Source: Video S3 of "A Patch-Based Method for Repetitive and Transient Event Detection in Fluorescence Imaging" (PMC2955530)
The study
The authors develop an automatic method to detect and count fluorescent spots that suddenly appear or vanish, as distinct from spots that move sideways. They test it on synthetic sequences and on live M10 melanoma cells stably expressing Langerin-YFP, a transmembrane receptor that is endocytosed and recycled, under several perturbations.

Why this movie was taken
It is an example of processing on a cell treated with nocodazole, which affects microtubule polymerization (1 h pre-incubation, imaged within the next hour without washing). Wide-field microscopy, 100x objective; each frame is a maximum intensity projection of a 4-plane stack, 200 ms exposure per plane, one stack per second for about 2 min. Grey/white is Langerin-YFP; the blue line is the automatic cell segmentation. Detected appearances are marked green and vanishings red. The side panel shows settings, frame number, mean intensity inside (orange) and outside (grey) the cell, and the distribution of minimum patch distances with its fitted curve. No scale bar.

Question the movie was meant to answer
With nocodazole, where is Langerin-YFP in the cell, and where and how often do spots suddenly appear or vanish?

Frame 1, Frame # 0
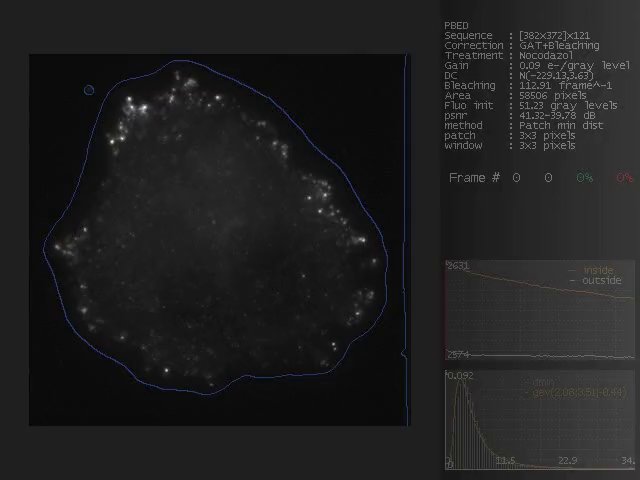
This melanoma cell carries Langerin-YFP, a transmembrane receptor that cycles between the plasma membrane and endosomes. Endocytic vesicles bring it in, and recycling carriers return it to the surface. In other work, Langerin recycles through a Rab11A/myosin Vb platform, and in M10 cells it shows up both around the centrioles and near the plasma membrane [PMC3618057]. Here nocodazole has had at least an hour to depolymerise the microtubules, so the movie asks what traffic persists without those tracks. A spot can appear suddenly when a carrier arrives in the imaged volume or a coat or cargo cluster forms. It can vanish when a vesicle leaves the volume, or when it fuses and its receptor spreads through the membrane.

At the start, the receptor is concentrated in bright puncta clustered in patches near the cell margin, with gaps between them. The interior holds only diffuse signal and faint, scattered spots, and no dominant central compartment is visible. Two untreated cells filmed for the same study have peripheral clusters too, but also a large, bright central compartment. The missing centre, rather than the presence of endosomes at the edge, is therefore what stands out here. Loss of inward, dynein-driven transport would explain it, though this is one treated cell and its centre could lie outside the four imaged planes. The zero event count says nothing about activity yet, since detection needs earlier frames for comparison.

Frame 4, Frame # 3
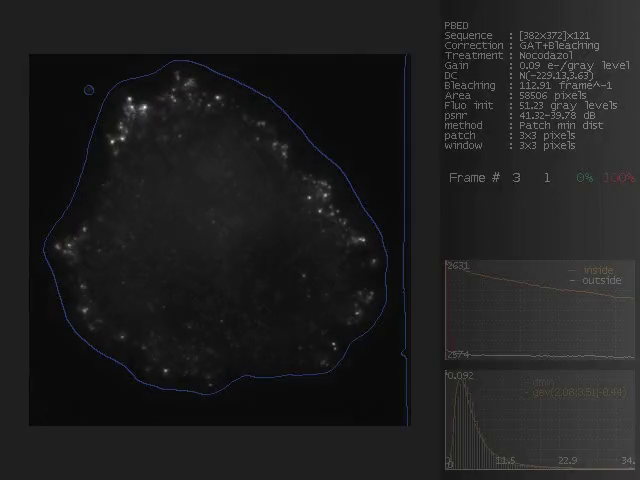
Langerin traffic continues at the cell edge, but only sparsely: one spot, in the gap between the upper-left and apical clusters, is marked as a vanishing one second into the movie, with no appearance marked. The count then stays at one, all vanishing, which fits a running total with little further activity, although a new event in each frame would read the same way.

The receptor at this site is rearranged rather than lost. An elongated, bright compartment at frames 0 and 1 resolves by frame 2 into two smaller puncta side by side, which are still there at frame 3. The brightest point falls by about half, yet the signal summed over the site hardly changes. Two endosomes moving apart, or one dividing, would explain this better than fusion with the plasma membrane or departure from the imaged volume.

The other large peripheral puncta hold their positions and spacing over these three seconds. In other cells, motors carry vesicles along microtubules at around a micrometre per second or more, so this stillness fits stranded endosomes, though many endosomes also pause in untreated cells. The faint interior spots fluctuate too weakly to follow as individual carriers.

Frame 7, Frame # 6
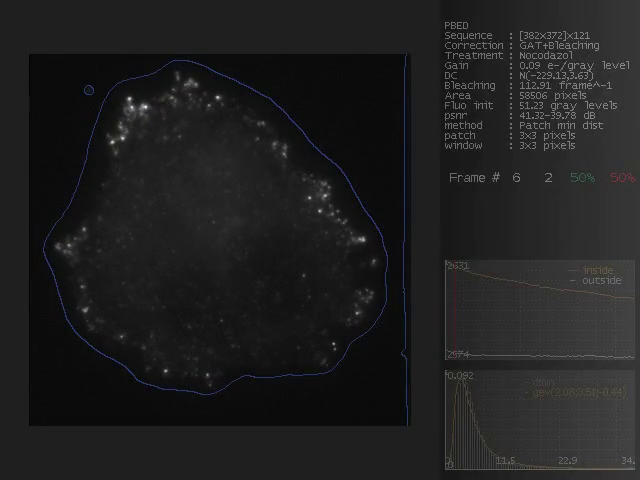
The cell now delivers receptor to a new site: a Langerin-YFP spot appears within one second at the lower margin, just inside an existing punctum, and is marked as an appearance at frame 4. It remains there as a compact punctum through frame 6. Clathrin coats in other cells usually build over tens of seconds, so this abrupt onset better fits a preformed carrier entering the imaged depth and then being held near the cortex. Its persistence without a spreading halo argues against immediate full fusion, though it could be docked. With microtubules disrupted, actin-based movement or diffusion might supply the short final step, but neither is visible.

The count stays at two after this event with no new marker, so it is a running total, which settles the earlier ambiguity. One vanishing and one appearance, both peripheral, are too few to compare rates. The other marginal clusters keep their arrangement, consistent with largely immobile endosomes.

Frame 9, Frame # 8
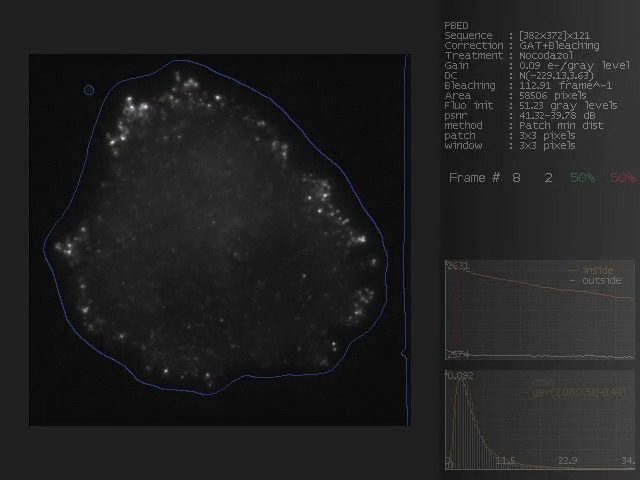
The cell makes no new detected delivery or loss of receptor over these two seconds: the running total stays at two. One endosome nevertheless gains Langerin-YFP without being marked. In the left-tip cluster, a dim, blurred member more than doubles in brightness between frames 6 and 7 and is compact and bright at frame 8, while its equally close neighbour does not change. A carrier joining it, or the endosome rising into focus, would fit. The detector therefore misses some abrupt gains, particularly where receptor was already present.

Elsewhere the bright puncta keep their places in the marginal clusters, with only small shifts in brightness. Confined motion like this would suit endosomes that have lost their microtubule tracks and are probably caged or tethered by cortical actin. The spot that arrived at the lower margin still appears compact beside its neighbour, which further favours a carrier held near the cortex over one that fused at once and released its receptor into the membrane. Faint interior spots come and go near the background level, so small vesicles may still be moving there undetected. A quiet two seconds therefore does not show that recycling has stopped.

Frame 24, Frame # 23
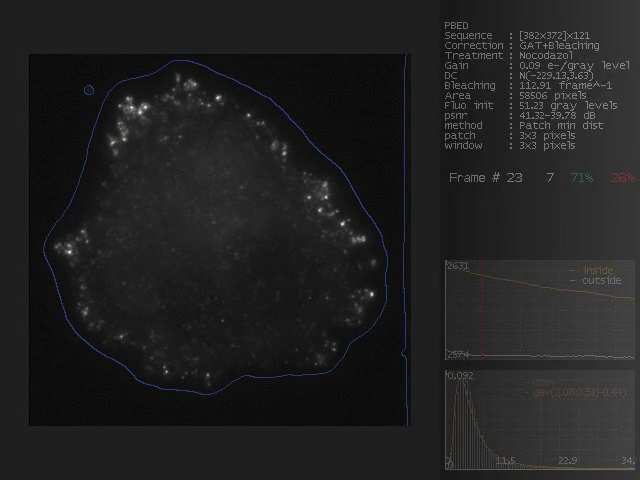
Langerin-YFP keeps arriving at marginal sites without intact microtubule tracks, in a brief run rather than steadily: five new events are counted by frame 16, four appearances and one vanishing, then none through frame 23. The appearances lie just inside the left tip (frame 10), in the inner part of the upper-left cluster (frame 11), at that cluster's outer side (frame 13) and on the outer side of the lower-right cluster (frame 16). In most of them the ring comes first and the spot is bright one second later. The vanishing (frame 15) is also in the lower-right cluster.

There, two neighbours change in opposite directions. The lower endosome loses most of its excess signal over about two seconds, while the outer one more than triples its signal between frames 12 and 18 and then stays compact. Receptor passing between them is possible, but no carrier is seen crossing and independent vertical shifts fit as well. The gain takes several seconds, so it need not be one abrupt arrival, and its retention argues against immediate fusion.

Farther up the right margin, the upper punctum of the right-hand chain doubles in brightness between frames 16 and 20 without being marked, while the cell's mean declines by bleaching. Receptor accumulation or a small vertical shift could explain it. Most clusters still keep their arrangement, and seven events are too few to show that arrivals outpace losses.

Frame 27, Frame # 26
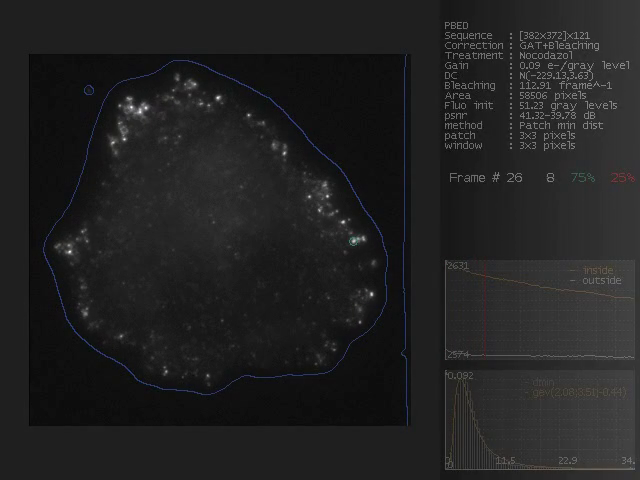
The cell ends about ten seconds without a detected event by adding Langerin-YFP at another marginal site, at the lower end of the right-hand chain of endosomes. The innermost member of a short row of puncta is only moderately bright through frame 25, then becomes a compact, bright spot at frame 26 and is marked as an appearance. Receptor was already present here, so a carrier may have moved in over, or beside, a resident endosome. Fusion between the two is possible but not resolved.

The neighbouring puncta keep their brightness, which argues against a whole-cell focus shift, although this one compartment could have moved vertically. Its onset within a second again suits a preformed carrier better than gradual coat assembly, but whether it is retained cannot yet be judged.

The total is now six appearances and two vanishings. Placed events remain peripheral, consistent with short-range traffic among dispersed endosomes, while the other clusters keep their arrangement.

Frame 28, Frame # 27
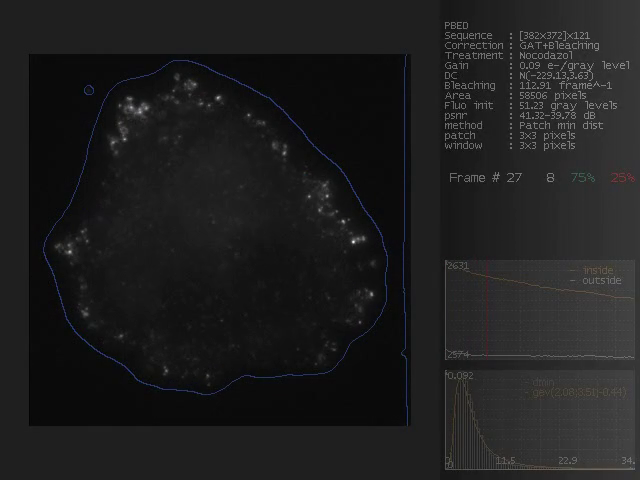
The cell keeps the Langerin-YFP it has just gained at the lower end of the right-hand chain: one second later the innermost punctum of that short row is still bright and compact, with no halo spreading around it. It has in fact gained more signal and is now the brightest punctum in the cell. This answers part of what frame 26 left open, since the gain was not a single-frame flicker. It weighs against a carrier that fused at once and released its receptor into the plasma membrane. A carrier held at the cortex, or one that joined or came to lie over a resident endosome, remains more likely, though one second cannot separate these.

No further appearance or vanishing is detected, so the total stays at eight, and the marginal clusters keep their arrangement. The interior haze, the faint spots and the surroundings outside the cell all look dimmer together, because the display is scaled to the brightest punctum. This is not a loss of internal vesicles, and the plotted cell mean shows no matching drop.

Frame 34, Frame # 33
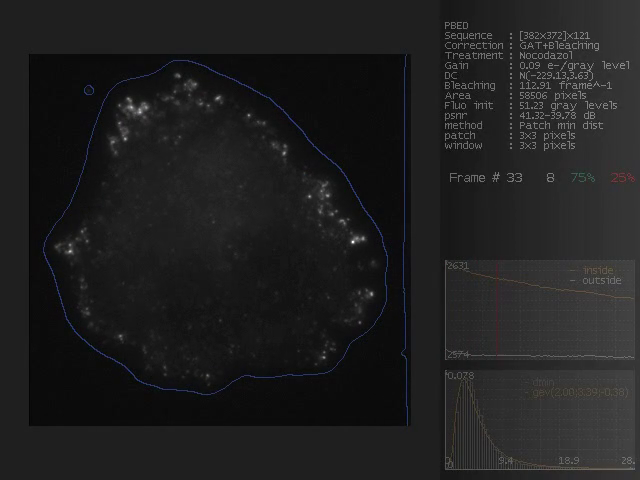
The cell retains the Langerin-YFP it gained at frame 26: the innermost punctum at the lower end of the right-hand chain is still bright and compact seven seconds later. An immediately fusing carrier that released its receptor into the plasma membrane is now an unlikely explanation. A carrier tethered in the cortex, or one that joined or came to lie over a resident endosome, still fits.

No new appearance or vanishing is detected, so the total stays at eight, and traffic again looks like scattered events separated by quiet seconds. Small brightness shifts continue within the marginal clusters, such as the endosome pair along the upper-right edge and the lower-right group. These suit local jiggling, overlap or slight vertical movement of confined endosomes better than long-range transport.

The interior haze and faint spots look slightly stronger again without a rise in the plotted cell mean, as expected when the display follows the brightest punctum. No central compartment is forming.

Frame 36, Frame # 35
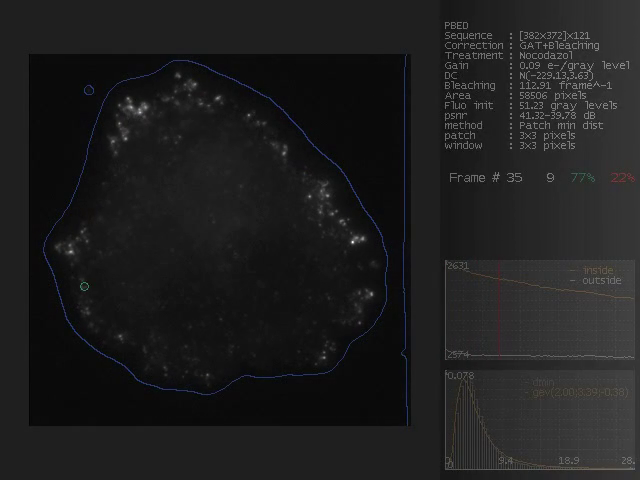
The cell makes its seventh detected appearance after about nine quiet seconds, this time on the left margin. The site is in the sparse string of faint Langerin-YFP puncta between the left-tip cluster and the lower-left group. It is marked at frame 35, and the total becomes nine, with two vanishings.

The strength of this arrival cannot be judged yet. A faint pair of puncta lay at the site at frames 33 and 34 and is no brighter now, but most earlier arrivals also became bright only in the second after they were marked. A carrier may be joining or settling beside these resident vesicles, or one of them may be rising into the imaged depth. What the site does next will help separate these.

Detected events are therefore not confined to the brightest endosome clusters, though they remain peripheral. The compartment that gained receptor at frame 26 is still bright and compact after nine seconds, and the other clusters hold their arrangement.

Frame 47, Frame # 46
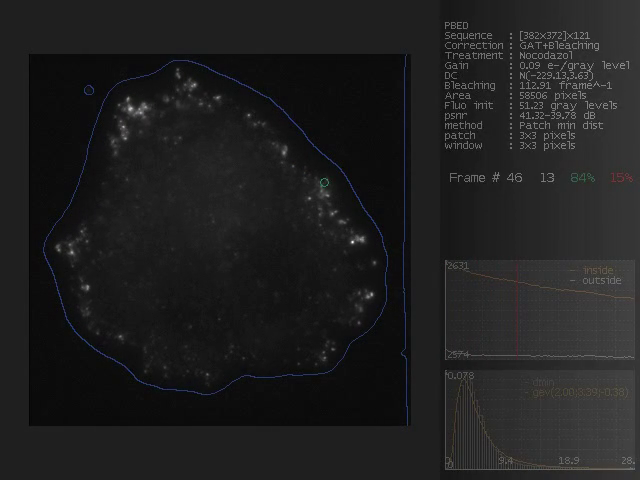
The cell enters a busier phase of peripheral receptor traffic: four appearances and no vanishings in eleven seconds bring the total to eleven against two. They lie in the upper-left cluster (frame 37), at the outer end of the left tip (frame 41), at the cell's apex (frame 42) and at the outer end of the upper-right cluster (frame 46).

The upper-left endosome stays bright for nine seconds and the left-tip spot for five, so most of their Langerin-YFP is retained. At the apex, a small separate spot lines up on the edge side of a resident bar-shaped endosome, which fits a carrier settling beside it. The frame-46 site has not yet visibly brightened.

The left-margin arrival marked at frame 35 proves strong: the faint pair there becomes one bright, elongated compartment by frame 37, four to five times its earlier signal. It then fades slowly and changes shape by frame 46, so the gain may not be stable. An isolated punctum on the right margin also sharpens and doubles in brightness without being marked. Arrivals are starting to outnumber losses among detected events, but this need not mean net delivery: receptor may leave gradually or in small vesicles the detector misses. The clusters stay in place, so traffic probably remains short-range.

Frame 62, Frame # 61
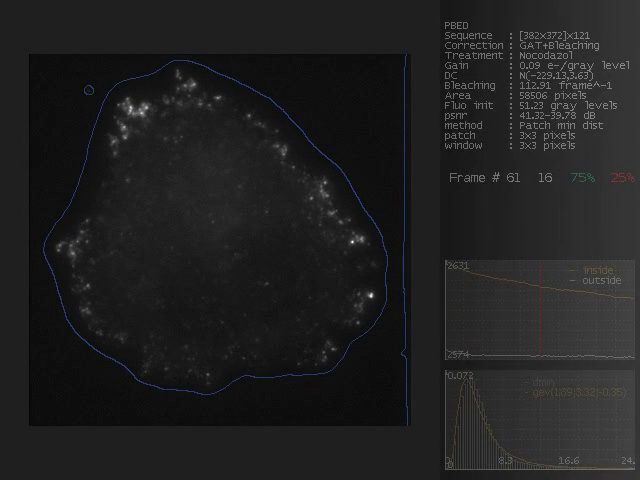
The cell shows its clearest piece of moving traffic: a receptor-rich carrier separates from the left-margin endosome that gained Langerin-YFP after frame 35 and travels toward the cell edge. The compartment divides at frame 47. From frame 49 the smaller, compact part moves away, curving outward over about 4% of the cell's width by frame 53, and within the next second its bright point collapses into a faint patch that fades over a few seconds. Fusion with the plasma membrane would fit, and so would a drop out of focus. Short-range outward movement therefore survives nocodazole, presumably by actin or diffusion; in nocodazole-treated HeLa cells, long endosome runs are lost but some rapid, short movements remain [PMC3167862]. The vanishing marked at frame 49 is this carrier leaving its position, so it is sideways movement rather than true disappearance.

The other two events bring the totals to twelve and four. An appearance (frame 49) adds signal to the inner side of the lower-right cluster's outer endosome, the cell's brightest compartment by frame 61. A punctum on the lower-left margin vanishes within a second after frame 59. On the right margin, the isolated punctum loses most of its compact signal just as abruptly between frames 47 and 48 without being counted. The frame-26 compartment stays bright after 35 seconds, and the marginal clusters stay put.

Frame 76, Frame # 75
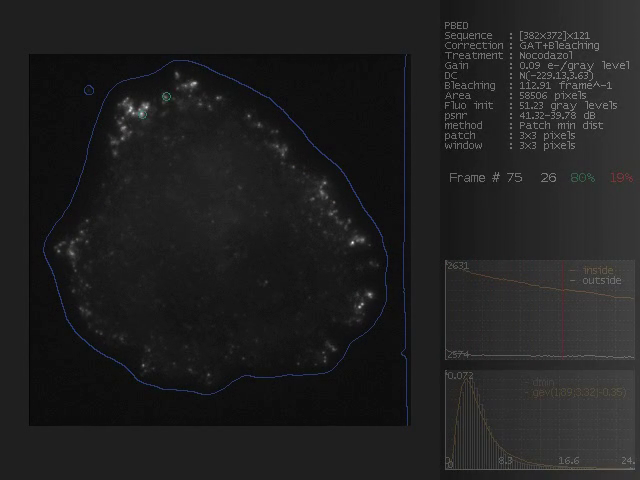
The cell enters its busiest run of receptor arrivals so far: nine appearances and one vanishing in fourteen seconds bring the totals to twenty-one and five. The arrivals lie at several places along the margin: three in the upper-left cluster (frames 62, 71 and 75), two in the gap toward the apex (68 and 75), one in the apical cluster (72), two in the lower-right cluster (63 and 68) and one on the lower margin (72).

Two arrivals, seven seconds apart, mark almost the same spot in the gap between the upper-left and apical clusters. The first newcomer is still present when the second is marked, so the site never empties. This favours a second carrier, or more of one compartment coming into view, at an occupied site over one vesicle leaving and returning.

The vanishing (frame 62) falls on the lower-right cluster's outer endosome. It abruptly loses about a third of its signal but does not disappear. One to four seconds later a punctum just inside it becomes bright, gains a companion after frame 68, and stays so through frame 75. Receptor transfer between these neighbours is possible, but independent vertical shifts fit too, and no carrier is seen crossing.

The clusters stay marginal, so loss of microtubules has not stopped local traffic.

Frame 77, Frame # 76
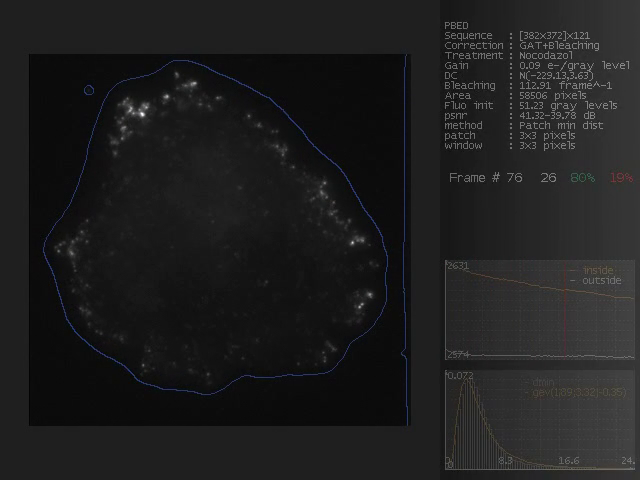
The cell adds Langerin-YFP at both sites marked a second earlier, roughly doubling the signal in each within one second. The punctum at the inner edge of the upper-left cluster becomes the brightest in the cell. The spot in the gap toward the apex, already present since its first marking seven seconds before, becomes larger, bright and compact.

Both gains fall on compartments that already held receptor, so carriers probably joined or settled over them, although each compartment could also have risen further into focus. Neither signal spreads, which weighs against immediate fusion with receptor release into the plasma membrane. At the gap site, the stepwise increase without an empty interval makes a single vesicle bobbing in and out of view unlikely.

No new event is counted, so the totals stay at twenty-one and five. The right-hand clusters hold their positions, and their slight dimming, shared with the interior, reflects a display scaled to the new brightest punctum. The gains are therefore local rather than a whole-cell focus shift.

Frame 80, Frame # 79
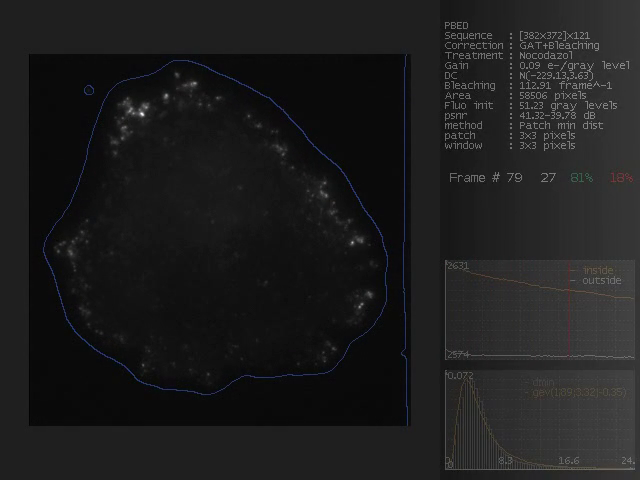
The cell continues its run of peripheral receptor arrivals with one more, in the upper-right chain of endosomes, which contributed no appearance during the previous burst. A Langerin-YFP spot is marked at frame 77, against the outer side of a resident punctum. Two seconds later the site holds well over half as much signal again and is about as bright as its neighbour, from which it is barely separated. A small carrier settling beside the endosome would fit, as would the endosome itself shifting slightly or changing depth. The totals become twenty-two appearances and five vanishings.

The upper-left punctum and the spot in the gap toward the apex, both marked at frame 75, keep the signal they gained for three further seconds. Retention again looks more likely than immediate fusion with receptor spreading into the plasma membrane, although slow vertical movement remains possible. Elsewhere the clusters keep their arrangement, with only small brightness fluctuations.

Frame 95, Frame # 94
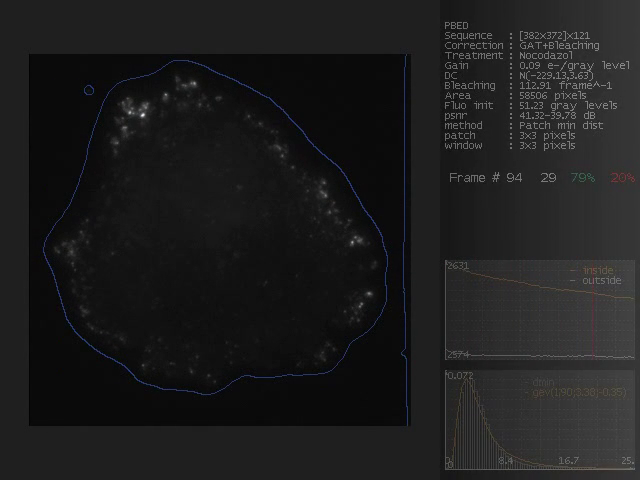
The cell drops from its busy run of receptor arrivals to sparse traffic: one vanishing at frame 83 and one appearance at frame 86, then none for eight seconds. The totals become twenty-three and six.

The vanishing is in the lower part of the upper-left cluster, where a compact punctum disappears within a second among resident endosomes that stay. No spreading ring of signal surrounds it afterwards, so a vesicle leaving the imaged depth fits at least as well as fusion. The appearance lies in the outer part of the same cluster, where a resident endosome brightens and keeps its gain through frame 94. A carrier that settled beside or joined it fits, and so does a vertical shift. The bright punctum at this cluster's inner edge has now kept its signal for nineteen seconds after its frame-75 marking, and the gap spot also remains, though it has become elongated and slightly dimmer.

On the right margin, both members of the lower cluster keep their receptor: the inner pair that formed after frames 63 and 68 holds steady relative to the cell's diffuse signal, while the outer endosome brightens again. Endosomes still remain peripheral after about fifteen more seconds, with no visible inward transport.

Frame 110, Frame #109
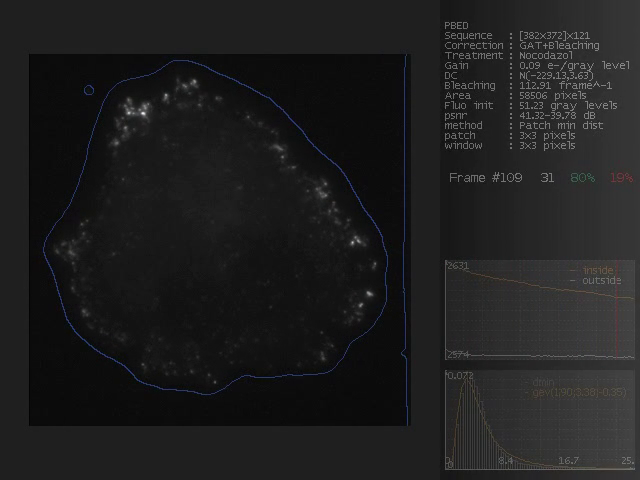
The cell makes two more Langerin-YFP arrivals on the right margin, at frames 96 and 99, then none for ten seconds, bringing the totals to twenty-five appearances and six vanishings. Both sites already held receptor earlier, so they look like reused positions rather than new ones.

The first lies between the right-hand chain and the lower-right cluster, where an isolated punctum abruptly lost its compact signal between frames 47 and 48 and left only a faint blur. It regained faint structure by frame 94, doubles in the second after its marking and remains distinct at frame 109. The second falls on the inner side of the lower cluster's outer endosome. That compartment lost about a third of its signal after frame 62 but never emptied; now it jumps by about half and is still compact and brighter than before ten seconds after marking. Loss and return at a fixed site fit a tethered endosome moving vertically through focus, though departure of one carrier and delivery by another fit too. Retention without a halo still argues against immediate fusion.

Appearances here therefore should not all be counted as newly delivered carriers. The clusters remain peripheral, with no inward transport visible.

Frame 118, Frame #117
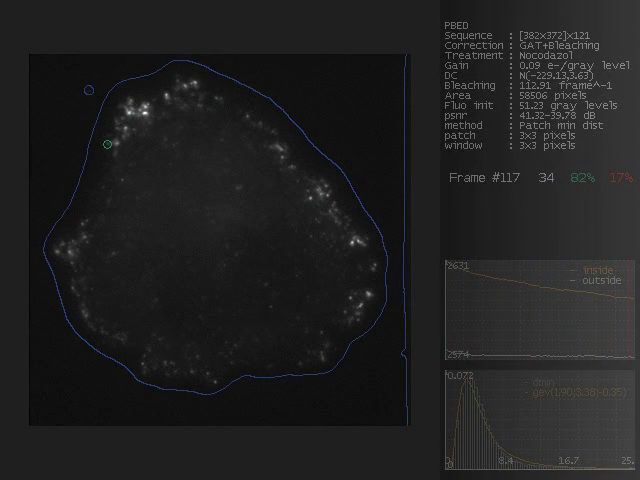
The cell resumes sparse receptor traffic at its margin: three appearances and no vanishings in eight seconds bring the totals to twenty-eight and six. The frame-110 arrival lies in the inner part of the lower-right cluster, well inside the outer endosome, and stays compact for the following seconds. The frame-115 arrival becomes a bright, compact punctum by frame 116 on the inner side of the upper-right chain. A punctum occupied this position for most of the first minute and had gone by frame 94, so this too is a reused site. The frame-117 arrival lies outside a resident punctum at the lower end of the upper-left cluster. It is barely above background so far, but spots usually brighten only in the second after they are marked, so it cannot be judged yet.

In the lower-right cluster, the outer endosome looks somewhat dimmer again than at frame 109, which fits vertical movement of a tethered compartment, without excluding export.

The excess of appearances need not mean net delivery: the cell mean shows no matching rise, and receptor may leave too gradually to be detected. The clusters remain peripheral, consistent with traffic confined near the cortex.

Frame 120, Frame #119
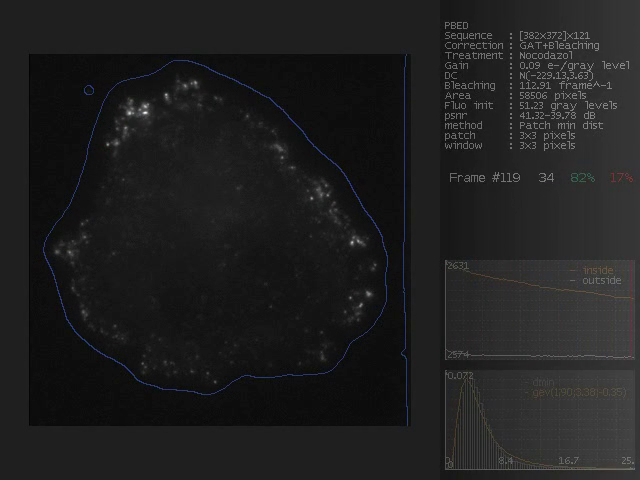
The cell retains the Langerin-YFP that arrived at the lower end of the upper-left cluster. By frame 118 this spot is compact and clearly brighter than at frame 117, and it remains so at frame 119. The resident endosome stays visible as a separate punctum just inside it, so movement of that endosome alone is unlikely. A carrier rising into focus and held near the cortex fits better than immediate fusion with receptor spreading, although two seconds cannot show lasting tethering.

No new event is detected, so about two minutes end with twenty-eight appearances and six vanishings, roughly fourteen and three per minute. Langerin endosomes have stayed in marginal clusters, and all the marked events fell in the belt between the outline and about a third of the way to the cell centre. Short-range traffic thus persists under nocodazole, probably by actin-based movement or diffusion. Reused sites, gradual losses and at least one vanishing that was really a carrier moving sideways mean these counts do not measure net delivery.

